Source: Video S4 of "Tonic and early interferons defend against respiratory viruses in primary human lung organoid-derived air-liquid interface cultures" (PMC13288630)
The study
The authors expand primary normal human bronchial epithelial cells as organoids, then differentiate them on transwell inserts at an air-liquid interface into a human bronchial epithelium (HBE) containing ciliated, secretory, goblet and basal cells. They infect it with common cold viruses and follow virus growth and interferon responses.

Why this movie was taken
It is the HCoV-NL63 example in a set of three infected cultures (the others are HRV16 and HCoV-229E). The culture was infected from the apical side at an MOI of 0.01 and filmed live 16 days later. Single panel, transmitted light as it appears, with no fluorescent marker. The paper describes high-speed video on a Leica DMIL microscope for particle transport; whether the same setup was used here, and whether particles were added, is not stated. There are 148 frames; frame interval and scale are not given, and no clock or scale bar is printed. No uninfected control is in the frame.

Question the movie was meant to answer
What is the condition of the cell layer, and what are its cilia doing, at this time after infection?

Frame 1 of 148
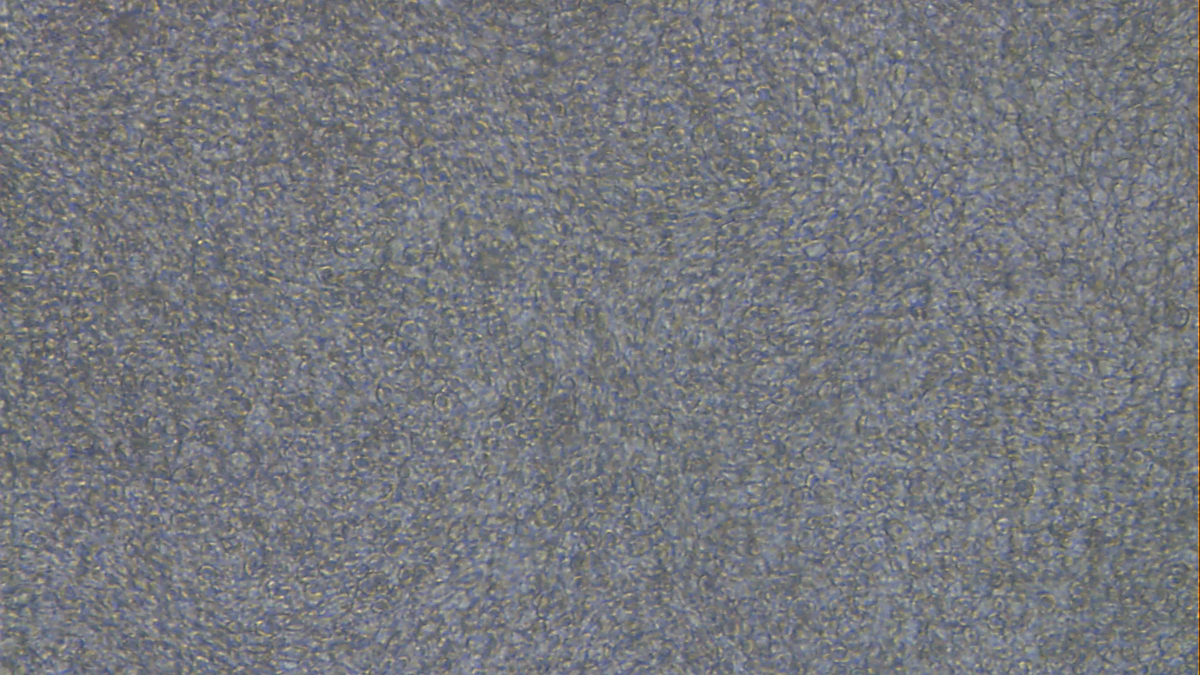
The human bronchial epithelium covers this field as a continuous, tightly packed sheet 16 days after HCoV-NL63 was added. Small cell-sized outlines abut from edge to edge, with no denuded patch and no large clumps of rounded, shed cells. In such pseudostratified cultures, basal cells sit on the insert membrane and replace losses, secretory and goblet cells supply mucus, and ciliated cells carry hundreds of dynein-driven motile cilia that push fluid and mucus along. Tight junctions seal the layer.

From other work, NL63 enters through ACE2, found largely on the apical surface of ciliated cells, so the virus could hit the very cells that power clearance. At an MOI of 0.01 few cells were infected at first, so any widespread effect would need rounds of spread, countered by interferon and basal-cell repair. An intact layer now could therefore mean little killing, or damage already repaired; without a label or uninfected control, this frame cannot say which, nor which cells are infected.

A few larger round profiles among the small ones are possibly goblet cells or swollen cells. Individual cilia are not resolved, and a still cannot show beating; the test is whether the apical surface flickers locally in later frames while the cell outlines stay put.

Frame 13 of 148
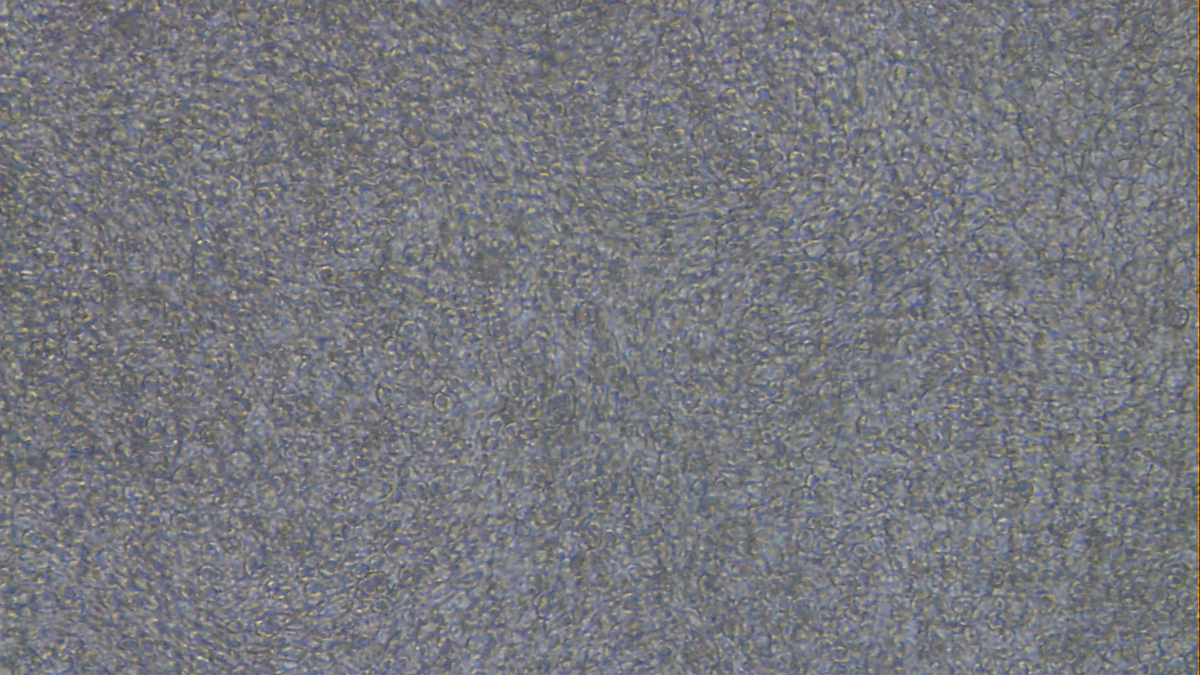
The ciliated cells are beating while the epithelium holds still as a sheet. Between fixed cell outlines, small spots on the apical surface brighten and darken again and again: one about three cells from a ring-like cell brightens at frames 3, 6, 9 and 12. Dynein-driven strokes would do this, because each sweep of a tuft bends the light differently while the cell body stays put. Video compression adds its own faint, sheet-wide changes, but it would not keep the same small spots alternating at a steady tempo.

The larger round cells and their neighbours keep their positions, and no cell rounds up, lifts off or opens a gap, so junctions and attachment to the insert are holding for now. With no frame interval given, this cannot rule out slow shedding or repair, and one cycle in about three frames cannot be turned into beats per second. Healthy airway cilia usually beat at around 10 Hz.

No mucus or debris is visibly carried across the cells, leaving transport untested.

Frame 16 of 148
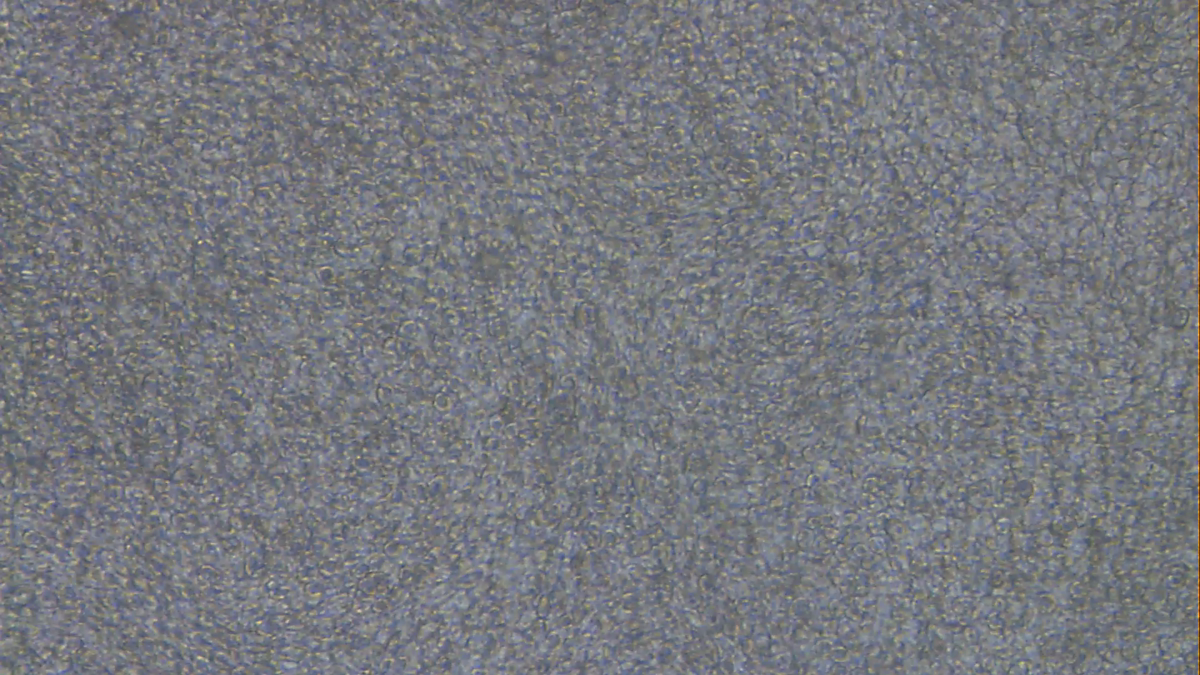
The epithelium did not visibly rearrange over these three frames, which span only about one ciliary stroke. The same round cells and the small outlines packed around them keep their places, and no cell rounds up, is extruded or pulls away from its neighbours. The sheet therefore looks continuous, though tight-junction barrier function would need a resistance or permeability measurement.

The spot that flickered near the ring-like cell brightens once more, at frame 15, on its earlier tempo, and the places that change fastest are still small and local. That fits continued beating, although so short a stretch could not show a rhythm by itself. In the latest frame fine apical detail softens across the whole sheet at once, which points to video compression or a slight focus change. Cilia that stopped or changed their stroke would more likely alter contrast cell by cell or patch by patch, so this softening neither weakens nor strengthens the evidence for beating. Small bright spots on the surface stay where they are, so no transport is seen, though they may be fixed parts of cells rather than free mucus or debris.

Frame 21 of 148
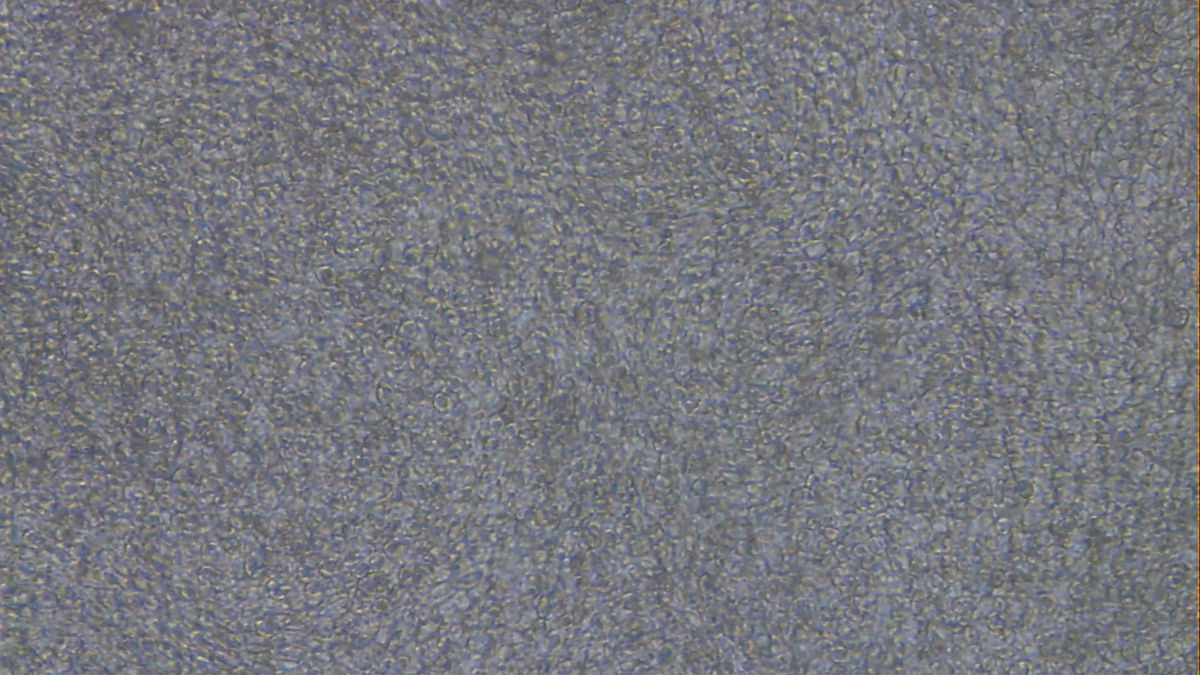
The ciliated cells keep beating at scattered spots over these five frames. The spot near the ring-like cell brightens at frames 18 and 21, still three frames apart, and a second spot farther across the sheet brightens at 16 and 20. Slightly different tempos at separate places are what independent ciliated cells would give, and not what one sheet-wide imaging change would give.

The flicker is uneven: the liveliest spots change about four times as strongly as the quietest areas. A mosaic of ciliated cells beside quieter secretory and goblet cells would probably look like this, although in places the cilia may instead be out of focus, sparse or still. Without a label, no quiet cell can be called infected and no beating cell uninfected.

The epithelium itself holds its arrangement. The pale round cells and the small cells packed around them keep their shapes and contacts, with no extrusion or gap, so nothing suggests active breakdown of the layer over this short stretch.

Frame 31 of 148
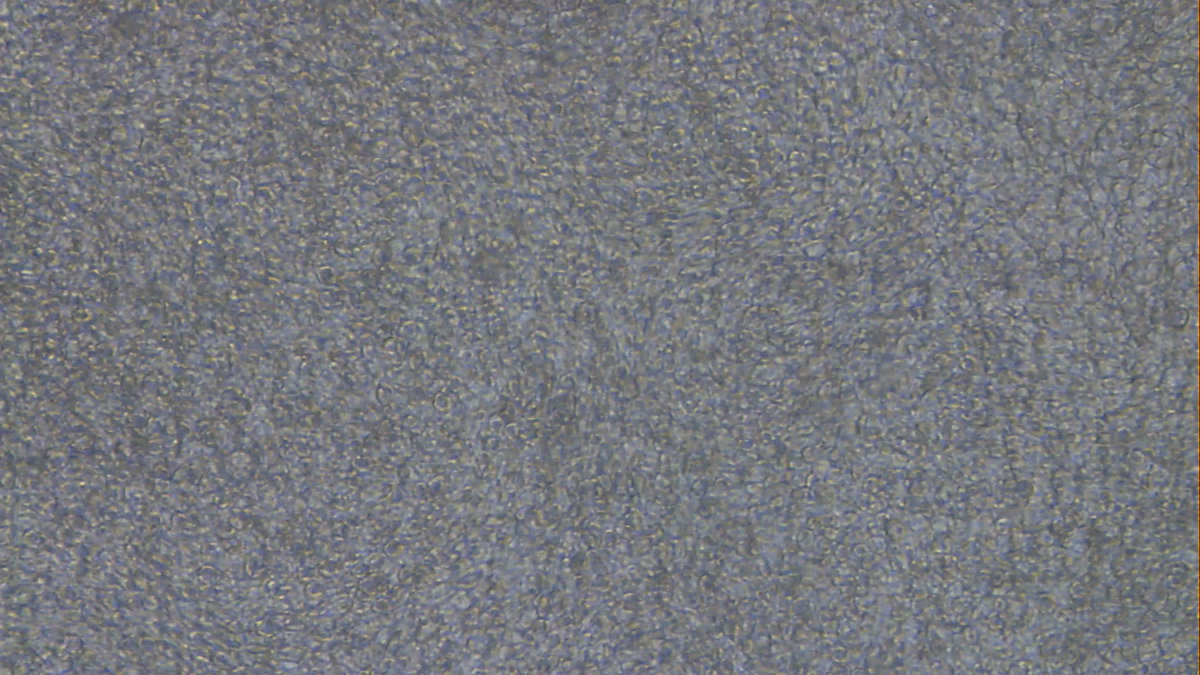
The epithelium stays locked in place while its cilia beat. The pale round cells and the small cells around them keep their shapes and neighbours, no cell is extruded, and the sheet does not slide or swirl. Mature airway epithelium is normally jammed, with each cell held by its neighbours, whereas wounded airway layers can become mobile (PMC7026004). Seeing no such movement fits a layer that is not closing a wound here, although slow migration could be missed because the frame interval is unknown.

Ciliary strokes recur through the stretch: the spot near the ring-like cell brightens at frames 24, 27 and 30, and the second, slower spot at 24, 28 and 31. Keeping separate tempos over several cycles marks these as local rhythms. Fine apical detail softens across the whole sheet in the latest frame, as it did at frame 16, which again fits compression or focus better than a change in stroke. No mucus or debris is carried across the surface, so beating is shown here without showing that it clears anything.

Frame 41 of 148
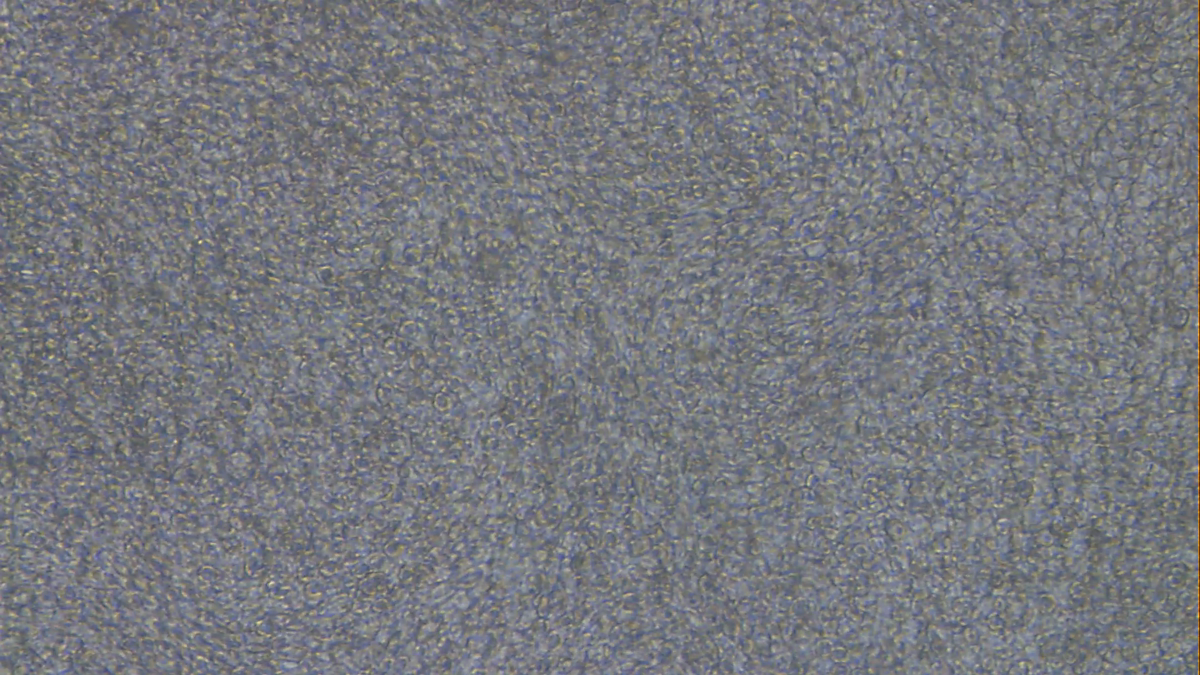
The cilia keep beating and the sheet beneath them is unchanged over these ten frames. The spot near the ring-like cell brightens at frames 33, 36, 39 and 41, and the slower spot at 35 and 39, so each place holds its own tempo. The axonemes there are still powered and their dyneins still cycling 16 days after NL63 was added, whether these cells escaped infection, survived it or replaced lost cells.

The ring-like cell and a pale round one nearby keep their outlines and neighbours, and neither swells, blebs or is pushed out. If either is a dying infected cell, it is not visibly progressing through lysis or extrusion here; a stable goblet cell would look equally quiet. Continuous outlines do not measure the barrier, because virus can disturb junctions without opening visible gaps.

Nothing is carried over the surface, and without an uninfected culture the share of cells still beating cannot be compared with normal.

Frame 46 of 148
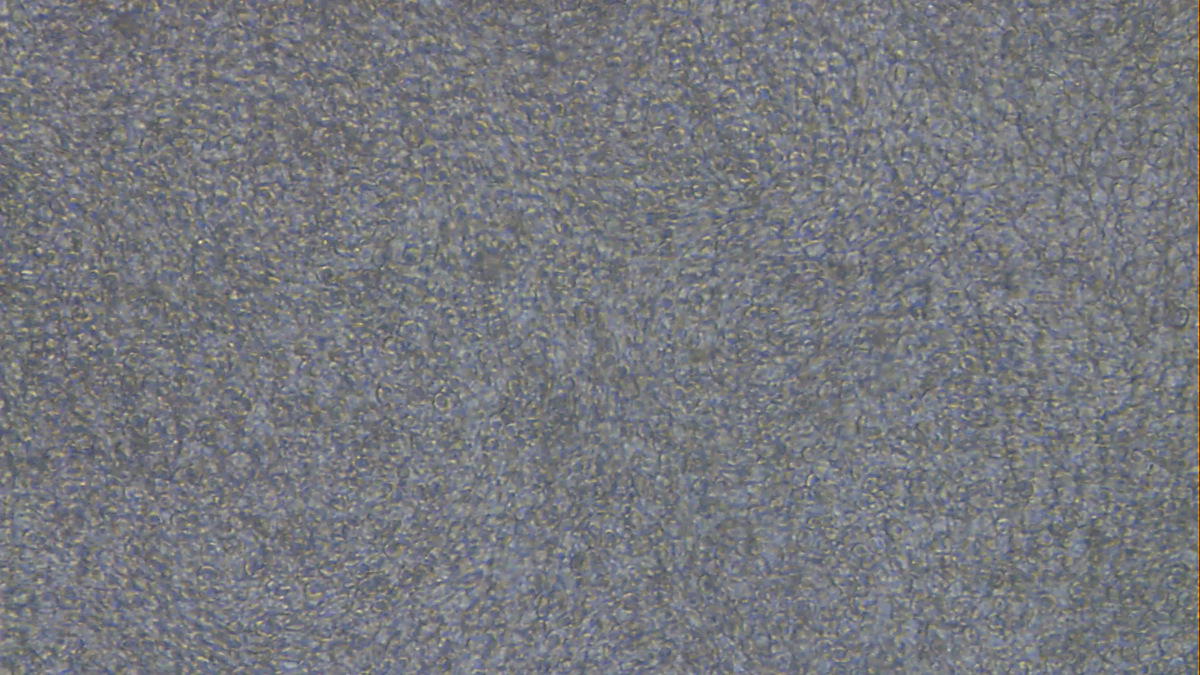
The cells did not visibly rearrange over these five frames, and ciliary flicker continues between their fixed outlines. The spot near the ring-like cell brightens at frames 41 and 44 and the slower one at 42 and 46, carrying on the tempos seen before. The pale round cell and the paler angular patch beside it keep their shape and neighbours, as do the small cells packed around them, and no cell blebs, is extruded or leaves a gap. The sheet therefore still shows no active cell loss, although shedding over hours could be missed if the frames are close together in time.

Fine apical detail softens across all cells at once in the latest frame, as it did at frames 16 and 31; this regular 15-frame spacing points to video encoding, making a focus change less likely and a ciliary cause very unlikely. Strokes at the active spots run across that cycle without keeping step with it. No mucus or debris is carried across the cells, and with no obvious free particle to follow, clearance remains untested.

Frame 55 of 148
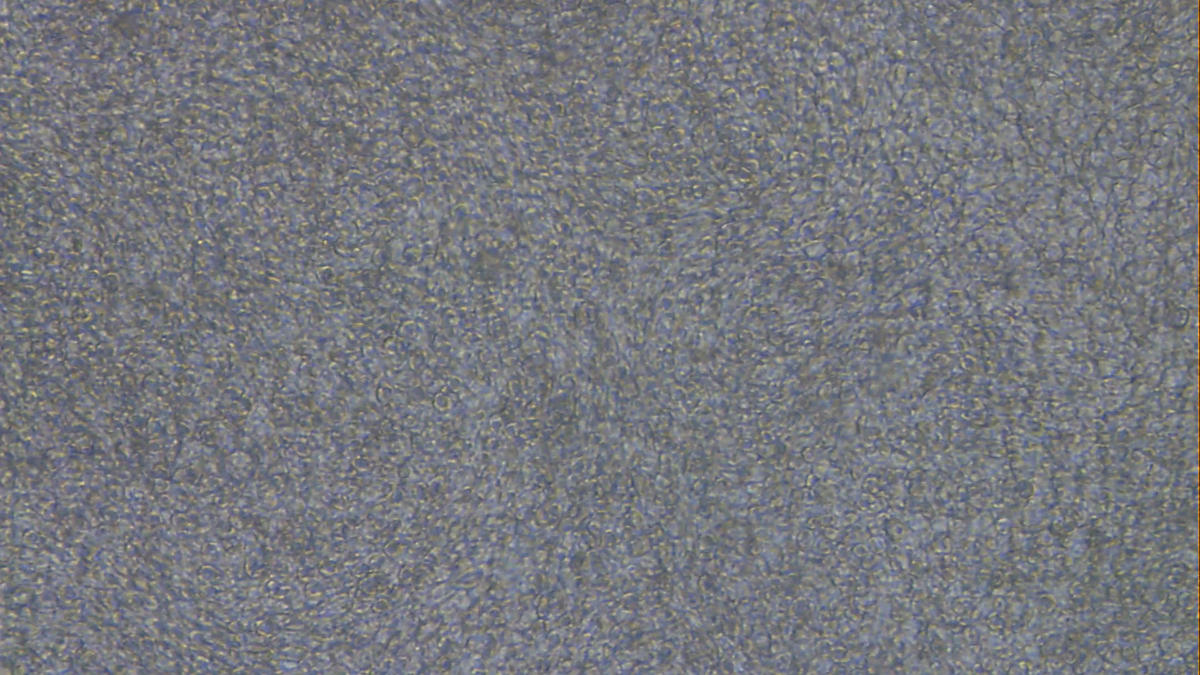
Ciliary strokes repeat at fixed places over these nine frames while the cell bodies stay still. A small spot about three cells from the ring-like cell brightens at frames 47, 50 and 53, and the slower one at 46, 50 and 54. Cilia can do this because they bend above the apical membrane while the cell bodies stay held by their junctions.

The ring-like cell and the small cells packed around it keep their outlines and contacts, with no blebbing, extrusion or new gap, so any loss or replacement of cells is too slow or too subtle to show here.

Beating does not by itself mean clearance, which also needs enough ciliated cells, a shared stroke direction and fluid of the right depth. Clear fluid or uniform mucus could move unseen without particles to mark it. The layer after NL63 therefore has both its sheet and some working cilia, but whether it still transports mucus is open.

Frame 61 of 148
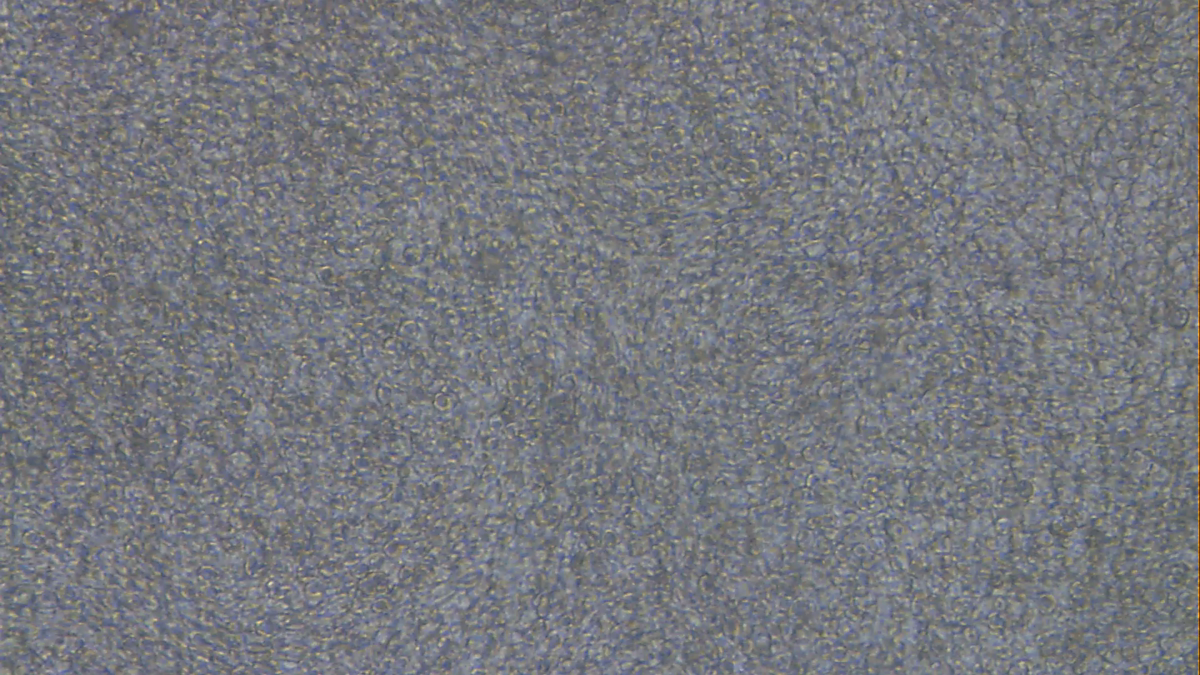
The epithelium did not visibly rearrange over these six frames, and the same spots keep beating. The one near the ring-like cell brightens at frames 56 and 59, extending its three-frame rhythm, while the slower one peaks once, at 58. The ring-like cell, the pale round cells and the small cells around them keep their outlines and neighbours, and no cell blebs, is extruded or leaves a gap, so the sheet shows no active loss or rearrangement over this stretch.

Fine apical detail softens across all cells again in the latest frame, exactly 15 frames after the last time, which strengthens the encoding explanation and means this change says nothing about the cilia. Before that frame, the liveliest spots change nearly five times as strongly as the quietest areas, so the apical surface is a mosaic and not uniformly still. The quiet areas could hold secretory or goblet cells, or ciliated cells with lost, slow or out-of-focus cilia, and nothing here links them to NL63.

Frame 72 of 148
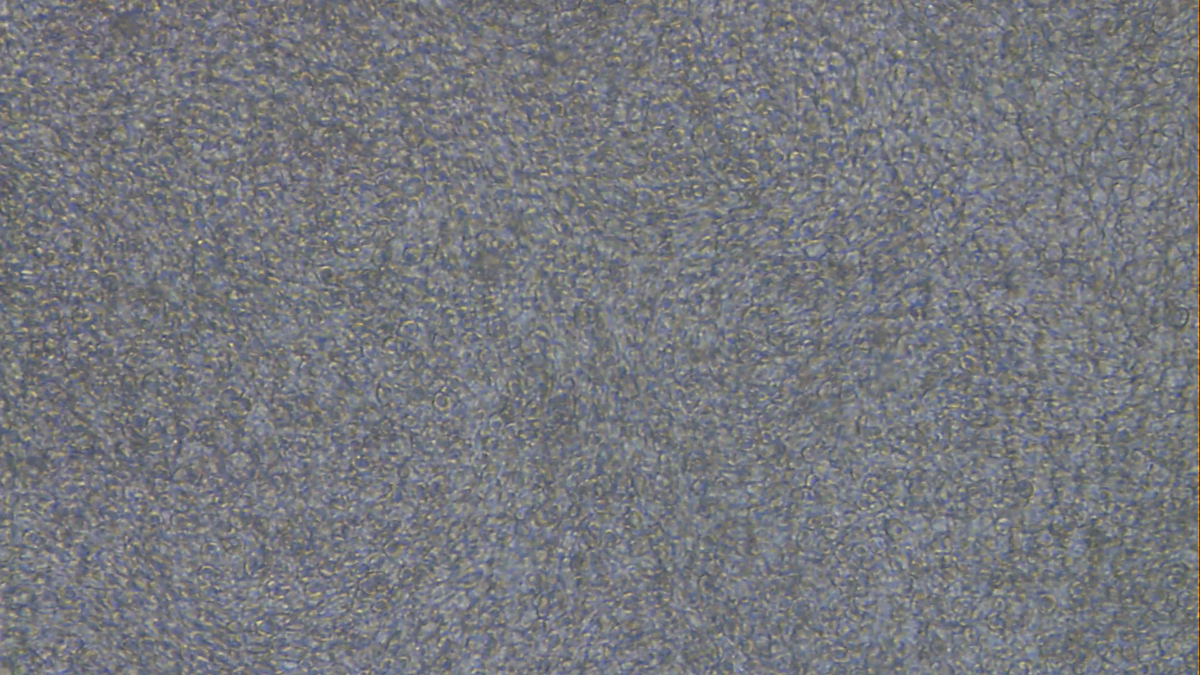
The ciliated cells sustain their beat over these 11 frames. The spot near the ring-like cell brightens at frames 62, 66, 69 and 72, and the slower one at 62, 66 and 69, so strokes recur several times in the same places. Motile cilia need a steady supply of ATP, so these cells are probably metabolically active at day 16.

The ring-like cell, the pale round cells and the small cells packed around them keep their outlines and neighbours, with no blebbing, extrusion or new gap. The sheet is therefore not visibly losing or rearranging cells, although the unknown frame interval leaves slow turnover by basal cells untested.

Toward one edge of the field, larger angular cells with sharp borders hardly flicker. They could be non-ciliated cells, ciliated cells that have lost or stopped their cilia, or cells whose cilia lie outside the focal plane. Nothing is carried over the surface, so clearance remains untested, and no quiet area can be tied to NL63 infection.

